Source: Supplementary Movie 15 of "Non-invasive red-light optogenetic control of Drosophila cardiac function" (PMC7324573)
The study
The authors express light-sensitive opsins in the Drosophila heart, shine red light (617 nm LED) on intact animals and image the heart at the same time by optical coherence microscopy (OCM), at several developmental stages.

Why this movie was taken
It is one of a series on early pupae expressing the inhibitory opsin halorhodopsin (NpHR) in the heart (UAS-NpHR; 24B-GAL4), given continuous red light for 1, 2, 5, 10 or 20 s. Here it is 20 s: the printed "20 s" is the light duration, not a clock. The protocol is 5 s without light, 20 s of light, then no light, in a recording of about 60 s. Top: label-free OCM cross-section; grey level is back-reflected near-infrared light, with no fluorescent marker. The heart is a tube near the dorsal side. Scale bars 20 µm. Bottom: "Dimension-Z" (µm), presumably the heart's size along the depth axis, against time (s), in black; the red line presumably marks the light and the red star the current point. Distinct images are roughly 0.19 s apart (estimated).

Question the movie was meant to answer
Does the heart's beating differ before, during and after the light, and if so, how?

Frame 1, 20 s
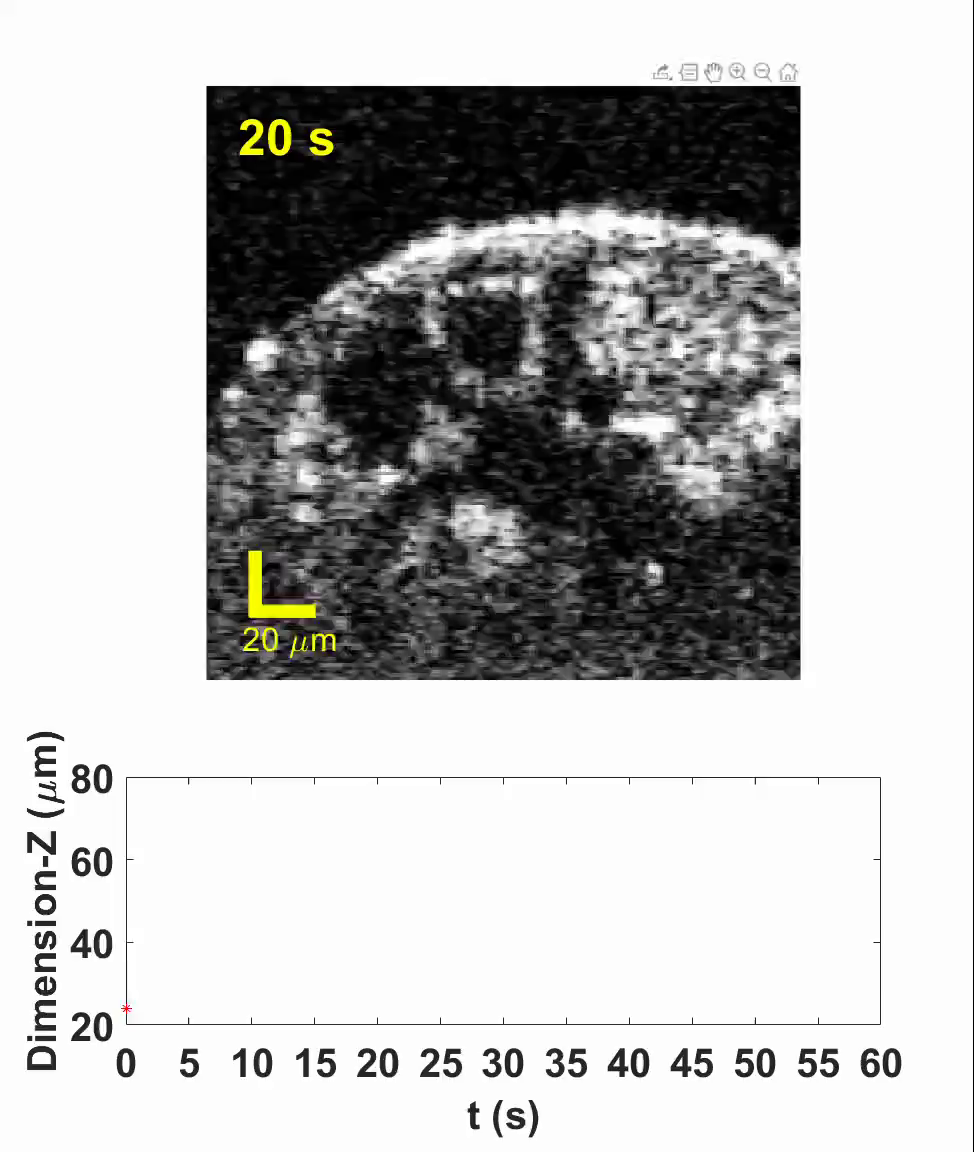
The heart of this early pupa is a muscular tube just under the dorsal cuticle, seen here in cross-section: a thin, strongly reflecting wall surrounds a dark lumen, because hemolymph scatters little light. The dark spaces flanking it are probably hemolymph-filled body cavity, and the bright granular mass beside it is probably lipid-rich fat body.

From other work, the fly heartbeat is myogenic. Cardiomyocytes fire calcium-based action potentials, the wall shortens and expels hemolymph, and the tube then reopens as the muscle relaxes, helped by elastic attachments to its surroundings. 24B-GAL4 drives NpHR in muscle, including this heart. Under red light NpHR pumps chloride inward, which should hyperpolarize the cardiomyocytes and hold them below firing threshold. If so, the heart should stop relaxed and wide during the 20 s of light, and beat again once pumping ends. Whether the block lasts that long, and how rhythm returns, is the test.

The plot stands at time zero, before the light, so the pump should be idle. The lumen is open but small, with Dimension-Z about 24 µm, near the bottom of the plotted range. That suggests the heart was caught near systole, but one frame cannot establish phase or rhythm.

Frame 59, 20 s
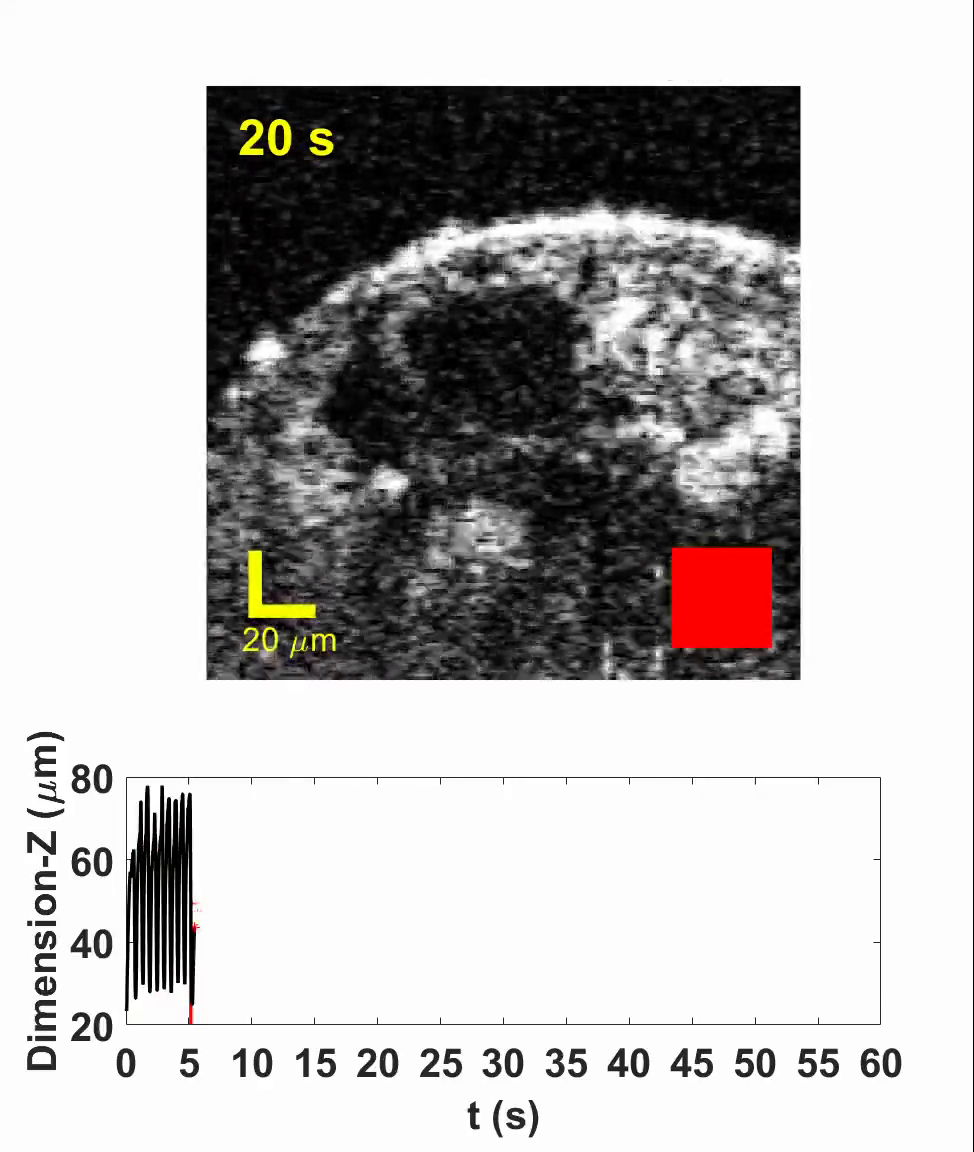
Before the light, this heart was beating strongly and regularly. The trace shows about nine fillings in 5 s, close to 1.8 beats per second at even intervals of about 0.56 s, with Dimension-Z swinging from about 28 µm to 71–78 µm after a smaller first peak. The trace is drawn more finely than the displayed images, so the variation between peaks is probably real beat-to-beat variation in filling. In systole the wall draws into a thick ring around a small lumen; in diastole it stretches thin and the lumen fills against the fat body, closing the flanking spaces. This confirms that the opening frame was near systole and supports those spaces being body cavity.

The light has now been on for a fraction of a second, so NpHR is presumably beginning to hyperpolarize the cardiomyocytes. Around light onset the heart still contracted to about 25 µm, about 0.6 s after the previous beat and so nearly on schedule, probably from an action potential already under way. It is now reopening, at about 44 µm. This could be ordinary refilling or the start of diastolic arrest; only a missing next contraction would distinguish them.

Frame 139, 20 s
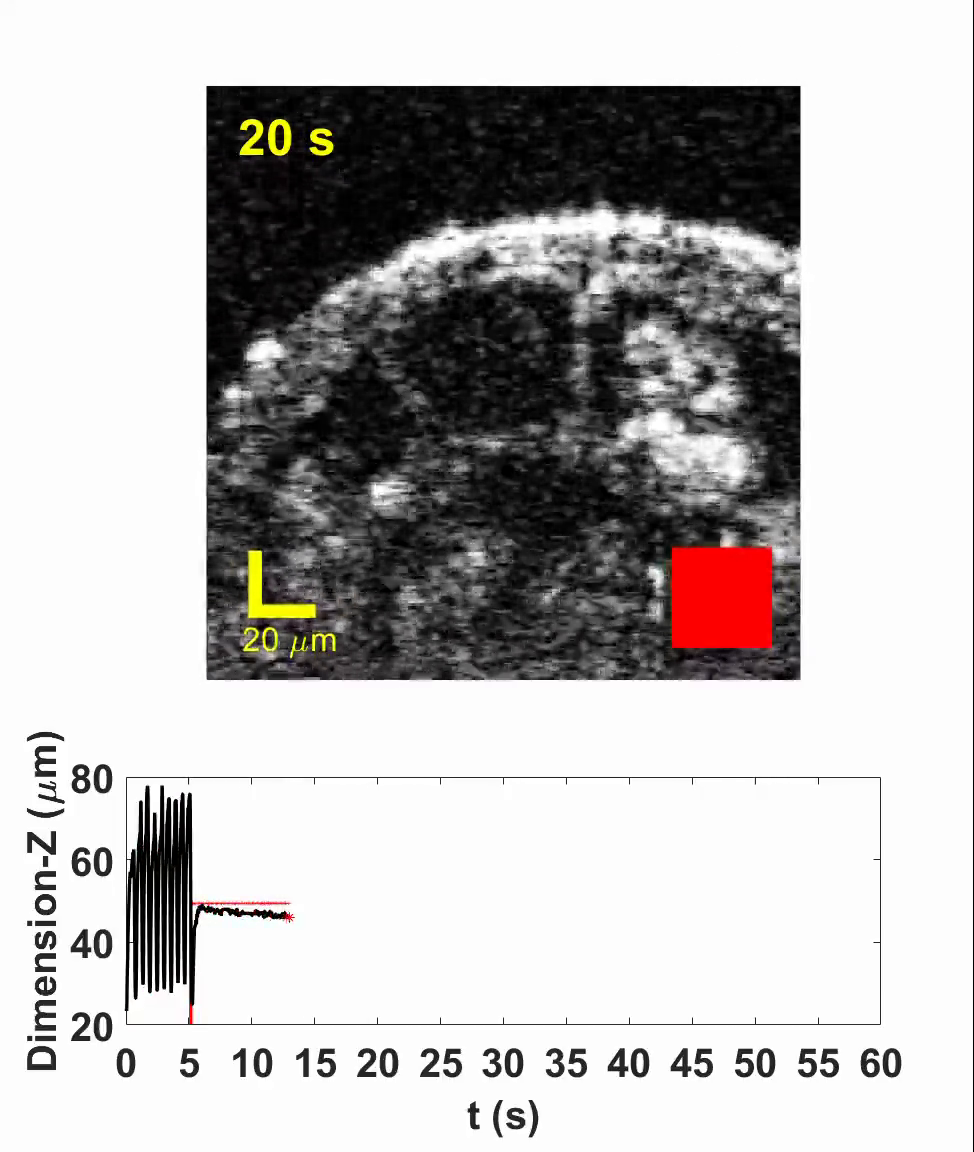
NpHR is holding the heart in arrest: after the contraction at light onset, the tube reopens to about 48 µm within roughly a second, and no beat follows through about 13 s. At its earlier rate it would have beaten about 14 times, so this was not ordinary refilling. The cardiomyocytes are probably hyperpolarized below firing threshold, as expected for chloride pumping.

The earlier prediction of a wide arrest needs correction: the heart stops at intermediate size, well short of its 71–78 µm filled peaks. Perhaps this is the resting size of relaxed muscle, and full filling requires hemolymph driven in by beating elsewhere along the tube; residual muscle tone is an alternative. Dimension-Z also sinks slowly to about 46 µm, which could reflect passive drainage or slight tone.

Meanwhile the fat body draws away from the heart, leaving a thin wall exposed beside a dark gap, probably because hemolymph redistributes into the body cavity once pumping stops.

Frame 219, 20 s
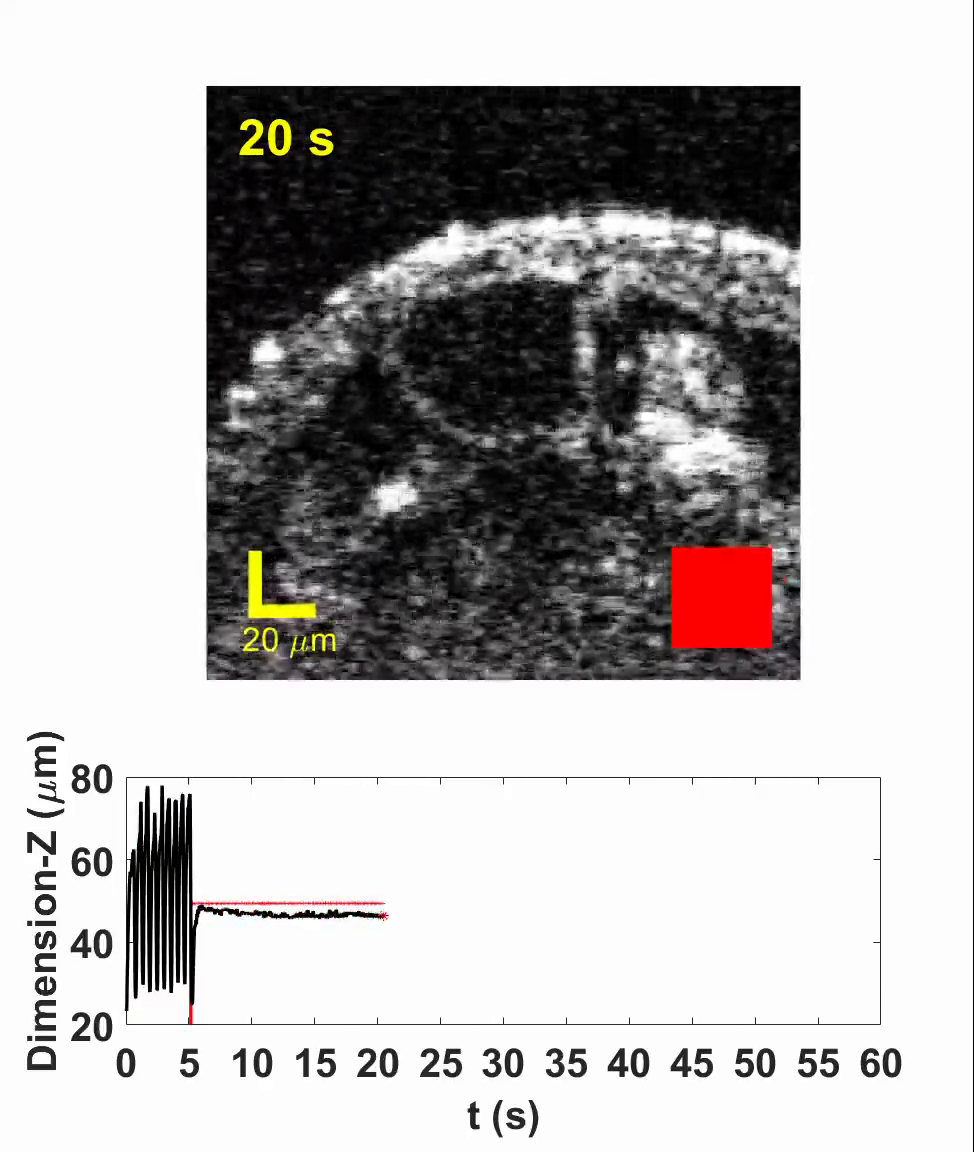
NpHR continues to hold the heart in arrest about 15 s into the light, without a single escape beat; at the earlier rate the heart would have beaten about 14 more times since the last note. From other work, halorhodopsin current can sag under continuous light and chloride can build up inside cells, both of which weaken the block. Any such loss here has evidently not let the cardiomyocytes reach threshold, although wall motion cannot reveal subthreshold voltage.

The slow narrowing has also stopped, with Dimension-Z level at about 46–47 µm. The thin-walled, open tube has probably settled where elastic attachments, wall stiffness, hemolymph pressure and any residual tone balance. The plateau argues against continuing drainage or progressively rising tone, but does not separate passive rest from steady tone.

The fat body sinks slightly and rounds up, widening the dark space beneath the dorsal body wall. Hemolymph may still be redistributing, though slow body movement could also shift the section.

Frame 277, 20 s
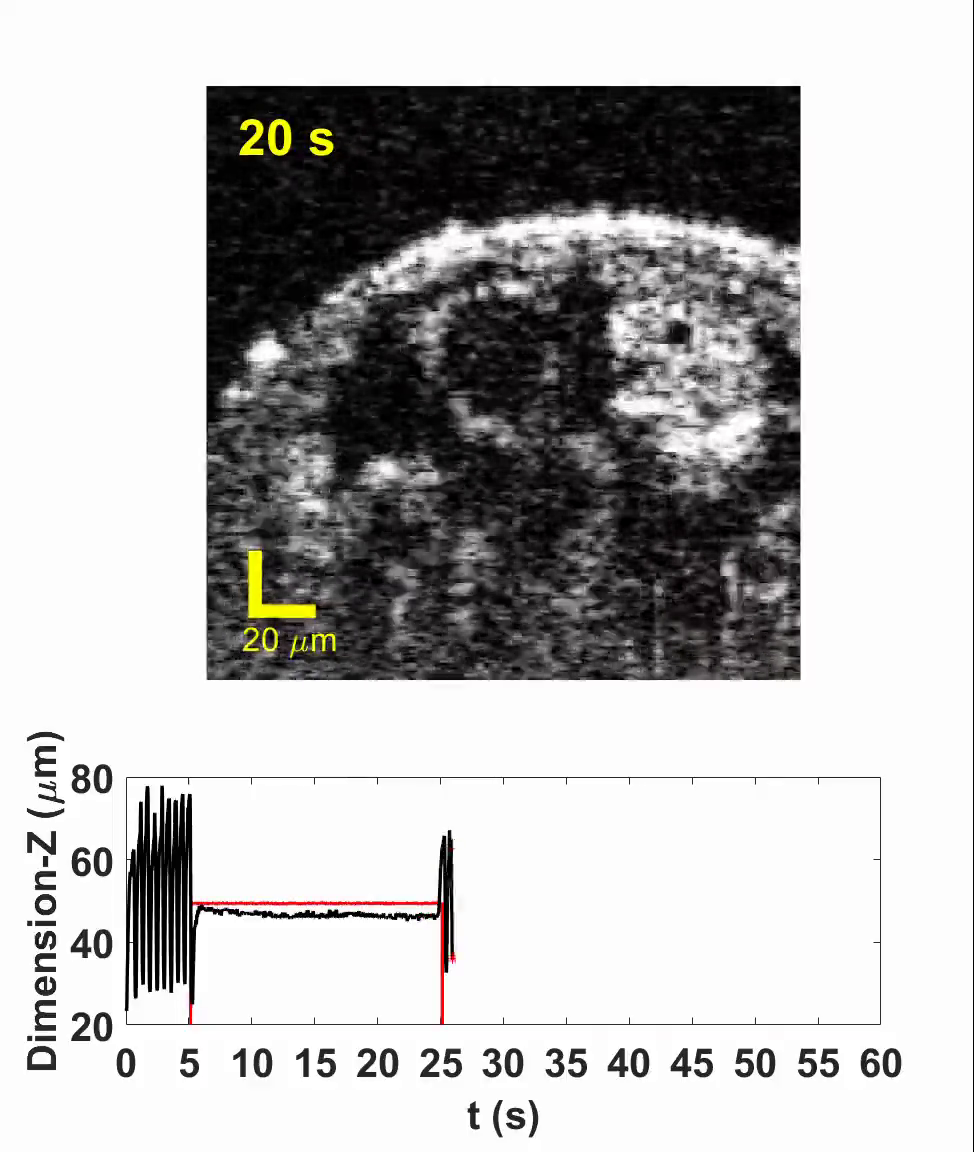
The heart restarts almost exactly as the light ends, so the block lasted essentially all 20 s and reversed within a fraction of a second. NpHR pumping should stop at once in the dark, letting the cardiomyocytes drift back to threshold. From other work, abrupt halorhodopsin switch-off can cause rebound depolarization and firing, through chloride loading or voltage-gated conductances (PMC6882325), but wall motion cannot show this.

The first movement is filling: Dimension-Z jumps from about 46 to 66 µm, already reaching 58 µm while the light marker is still on. The tube then contracts to about 33 µm, refills to 67 and contracts again to about 36 µm. Widening first suggests that hemolymph arrived from a segment beating elsewhere, supporting the earlier idea about full filling, although release of residual tone would look similar. The early start is probably marker mistiming rather than an escape beat: companion recordings of this series, with 2, 5 or 10 s of light, also resume by widening within about 0.2 s of the nominal end of the light.

The first interval between contractions is about 0.5 s, slightly shorter than before the light, and the strokes are smaller. As the wall thickens around a narrowed lumen, the fat body has already risen most of the way back under the dorsal body wall, tying its displacement to the arrest.

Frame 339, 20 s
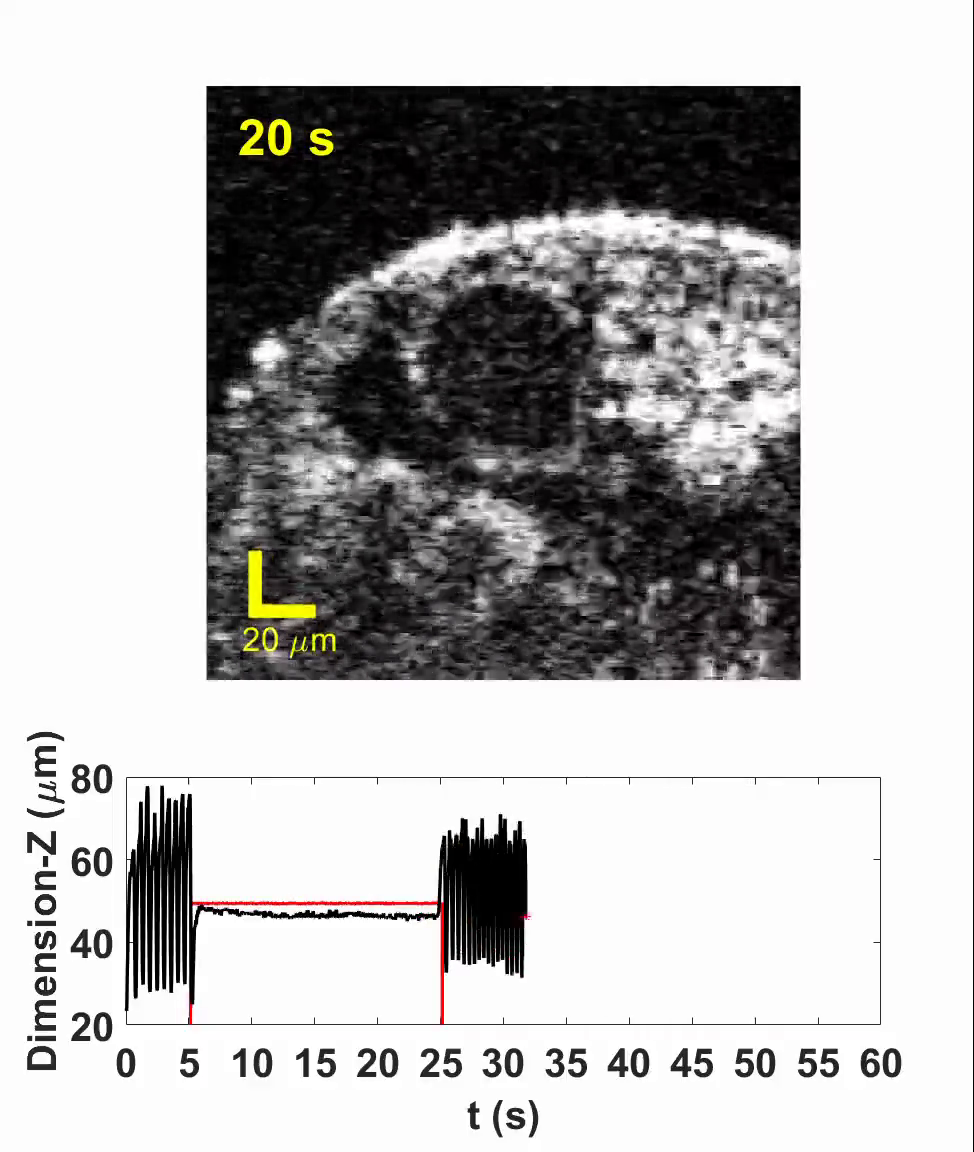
The heart has settled into sustained beating in the six or so seconds since its first recovered beats, with no pause or return to arrest. The 20 s block is therefore reversible, but the rhythm overshoots: beats came closer together over the first few seconds, reaching about 2.7 per second around 27–31 s against 1.8 before the light, and have since eased to about 2.5.

Each stroke is smaller. Dimension-Z runs between about 33–36 and 65–71 µm, so the tube empties and fills less, although contractions since about 30 s reach about 32 µm. Chloride loaded during pumping is a plausible driver of the faster firing: in larval fly heart the chloride equilibrium potential lies above rest, so chloride leaving the cells depolarizes them (PMC6789470). Redistribution of other ions could act similarly. Shorter beats also leave less time for filling and for calcium stores to reload.

The heart is now contracting through 46 µm, its size during arrest, yet the fat body lies close beside it instead of across a wide gap. That supports linking the displacement to lost pumping rather than to heart diameter alone.

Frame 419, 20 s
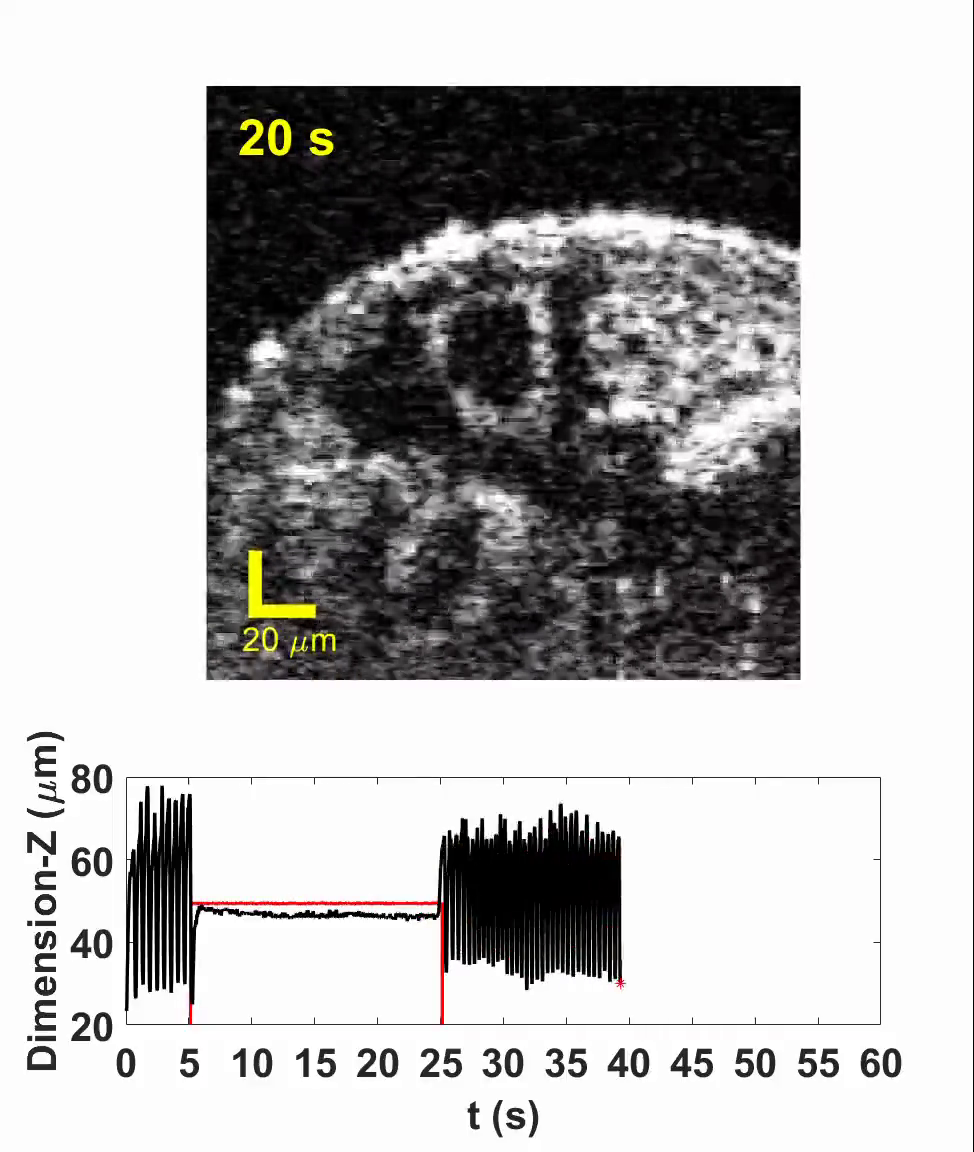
The heart keeps beating without a pause to about 14 s after the light, while its overshoot starts to fade: the rate declines from about 2.5 to 2.3 beats per second, still well above the pre-light 1.8. Contractions also partly regain depth. End-systolic Dimension-Z, which was 33–36 µm in the first recovered beats, is now mostly 30–33 µm, with most of the change between 30 and 32 s, so the deeper contractions noted last time have persisted. Filling changes less: peaks briefly reach about 73 µm, then return to roughly 65–72 µm, and usually fall short of the pre-light peaks.

The fast rhythm outlasts NpHR pumping itself, which should stop almost at once in the dark. A decline over many seconds fits cardiomyocytes slowly clearing chloride or restoring other ions while calcium handling and force recover, though a small shift of the imaged section could also alter the depth.

The heart is now in systole, its thick wall enclosing a lumen of about 30 µm while body-cavity spaces reopen beside it. The fat body nevertheless stays close under the dorsal wall, further evidence that its earlier sinking went with lost pumping.

